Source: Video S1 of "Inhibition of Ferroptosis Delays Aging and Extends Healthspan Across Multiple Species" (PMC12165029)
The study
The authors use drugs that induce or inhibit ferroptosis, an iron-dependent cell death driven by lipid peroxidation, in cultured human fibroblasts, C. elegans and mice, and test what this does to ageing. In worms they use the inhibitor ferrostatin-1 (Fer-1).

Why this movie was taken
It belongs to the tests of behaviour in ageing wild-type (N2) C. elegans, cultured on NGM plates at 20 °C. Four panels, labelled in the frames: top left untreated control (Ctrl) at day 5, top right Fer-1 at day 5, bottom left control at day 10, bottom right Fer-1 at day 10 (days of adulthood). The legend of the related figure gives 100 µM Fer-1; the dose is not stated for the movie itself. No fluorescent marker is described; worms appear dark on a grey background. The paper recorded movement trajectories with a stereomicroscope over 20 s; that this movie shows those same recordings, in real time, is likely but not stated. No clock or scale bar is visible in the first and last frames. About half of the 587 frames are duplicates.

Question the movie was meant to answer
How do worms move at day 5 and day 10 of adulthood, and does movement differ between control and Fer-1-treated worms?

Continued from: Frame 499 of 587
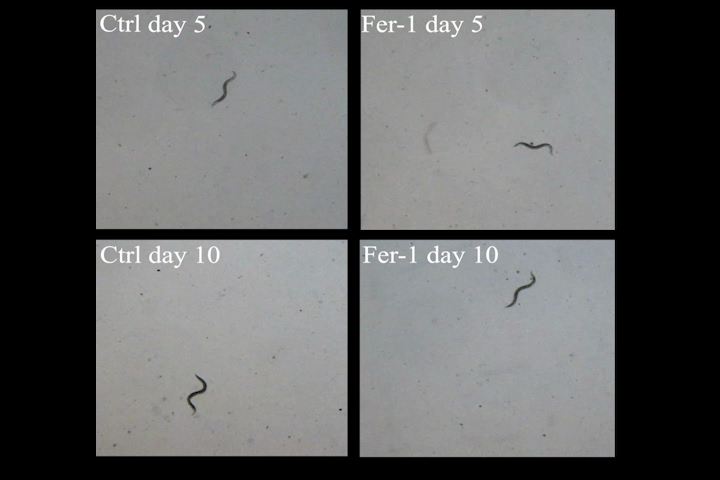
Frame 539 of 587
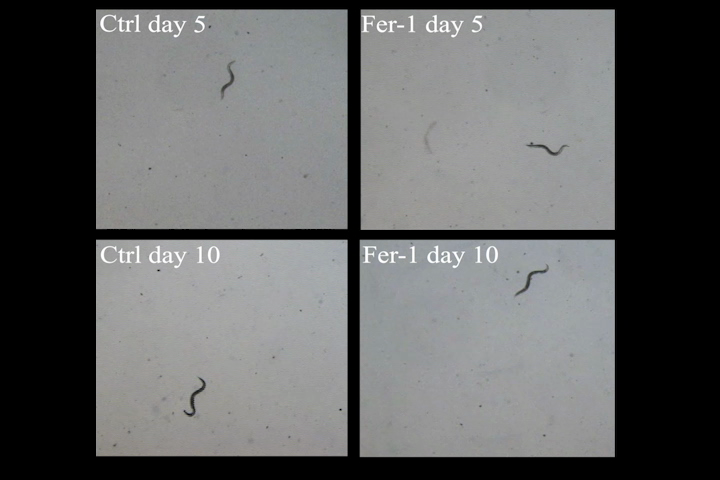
The day-10 control slows while its head keeps moving. Its head swings from one hook to the opposite one and holds it there, but the trunk bend behind flattens slightly and the tail slides only about a tenth of a body length into the rear bend, its smallest advance so far, despite a longer interval. Head muscles are still alternating, so weaker rearward propagation, reduced forward drive or the start of another steering movement could each explain this. Its earlier trunk flattening led into a change of heading, so this need not be lasting decline.

The other three advance roughly a quarter to a third, in line with the longer interval. The Fer-1 day-10 worm hooks its head one way, extends it, then begins to curl back, nearly a full head cycle. The Fer-1 day-5 worm regains a deep bend in its front half, so its shallow trunk was temporary, and its tail now nears the speck. This is the largest gap between the day-10 worms in a while, but one slow interval in one animal cannot show a Fer-1 effect.

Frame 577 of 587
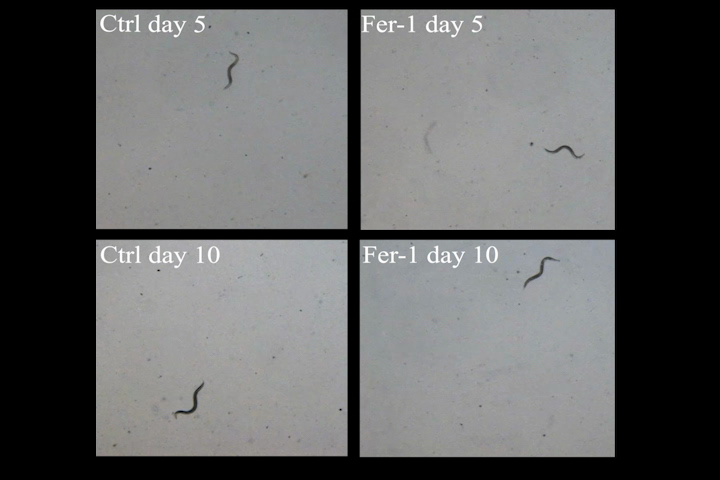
The day-10 control sends its wave rearward again but gains little ground. Its head uncurls from the hook it had held and its tip just starts the opposite bend, so the slow spell was not a new turn. The body threads into the old front bend, which stays nearly in place, while the rear bend straightens as contraction there probably fades. Because the wave still reaches the tail, failed propagation is less likely than a slower rhythm or weaker forward drive; the head held one bend for about twice the time its Fer-1 partner does, which supports the slower rhythm. The tail advances only about an eighth of a body length, least for a second interval.

The Fer-1 day-5 worm advances over a third, and its tail clears the speck, which stays behind. The Fer-1 day-10 worm extends its head, then flicks it to the opposite side; it and the day-5 control each cover about a quarter.

The day-10 control's lag now favours Fer-1 at that age. The Fer-1 day-10 worm has also led modestly in most intervals since mid-movie, but this is still one animal against another.

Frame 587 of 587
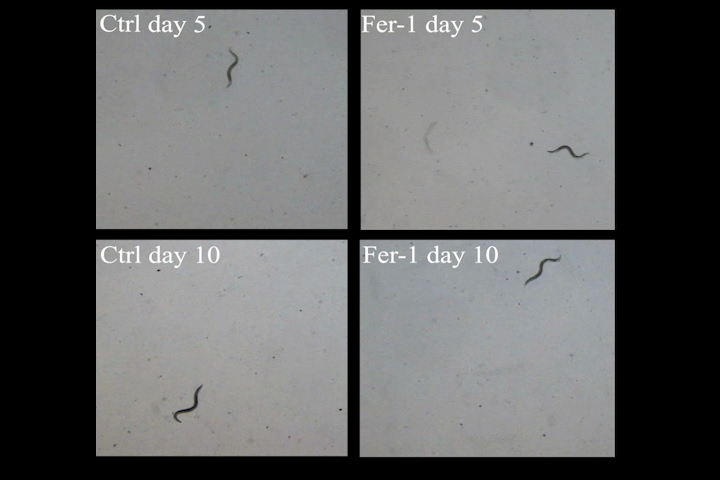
The day-10 control picks its pace up again as it commits to the next half-cycle: its head tip, which had only begun to bend, curls steadily into a clear hook while the trunk bend behind stays nearly in place on the agar. Its tail follows by roughly a twelfth of a body length in this much shorter interval, about as far as the other three. The recent lag was therefore probably a passing dip in forward drive or rhythm rather than failing muscle.

Both Fer-1 worms begin to bend their head tips to the opposite side, and the day-5 control slides forward along its S-shaped path.

Over the whole movie, all four worms alternate head bends and pass waves along the body, and both old worms steer with deep bends. Locomotion is clearly preserved at day 10. The Fer-1 day-5 worm outran its control in most intervals, and the Fer-1 day-10 worm, once past its reversal and turn, kept a faster head rhythm and gained somewhat more ground than its control. Both differences point toward Fer-1, but with one animal per condition they could be individual variation; any such effect needs measurements from many worms.

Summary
C. elegans crawls by passing dorsoventral bends along the body. Motor neurons contract muscle on one side and relax the other, and the agar's resistance to sideways slip turns the bends into thrust. All four worms kept this wave going. The head switched sides about every 30 frames in the Fer-1 worms, 36 in the day-5 control and 40 or more in the day-10 control (1.0–1.4 s if the movie is the 20 s recording).

The Fer-1 day-10 worm was reversing when the movie began, stopped at about frame 28 (1 s), made an omega-like turn until about frame 117 (4 s) and then crawled forward, with a brief trunk flattening around frame 193. The day-10 control crawled forward on a course that curved by roughly 100°, with long one-sided head bends and a deep bend around frames 377–441 (13–15 s). It slowed around frames 499–577 (17–20 s) and recovered. Both day-5 worms crawled forward throughout. The Fer-1 one moved past a dark speck, while the control made a deep head swing around frame 145 (5 s). Coordinated locomotion was therefore intact at day 10.

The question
The movie answers partly. Along its own body path the Fer-1 day-5 worm covered about 5.2 body lengths, against 3.5 for its control, and led in most intervals. At day 10, after the Fer-1 worm's turn (frames 145–587), it covered about 3.3 body lengths against 2.8, and ran much straighter. Neither day-10 worm was clearly slower than the day-5 control in body lengths. These differences point toward a Fer-1 benefit, but with one worm per condition they also fit individual variation. In another study, a different blocker of lipid peroxidation, liproxstatin-1, lessened the age-related fall in worm velocity across many animals (PMC7373428).

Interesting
1. The Fer-1 worms gain ground differently at the two ages. At day 5 the Fer-1 worm both bends about a fifth faster and advances about a fifth farther per bend than its control. At day 10 the Fer-1 worm bends about one and a half times as fast but advances a quarter less per bend. I am fairly sure of these numbers for these animals and unsure of any link to Fer-1. Posture tracking of many worms could separate rhythm, amplitude and slip.

2. The Fer-1 day-10 worm links a reversal to an omega-like turn (frames 1–117), as in known escape and navigation behaviour, so an old worm can still run backward and forward programs in order. I am sure of the sequence, but its trigger lies before the movie. Longer recordings could compare how often such turns occur with age and drug, with calcium imaging of SMD and RIV.

3. The day-10 control holds its head bent to one side about twice as long as to the other in much of the later movie, and its path curves. This may be steering or an age-related dorsoventral imbalance. I am sure of the asymmetry, not of its cause. Long tracks of many old worms would show whether the bias persists.

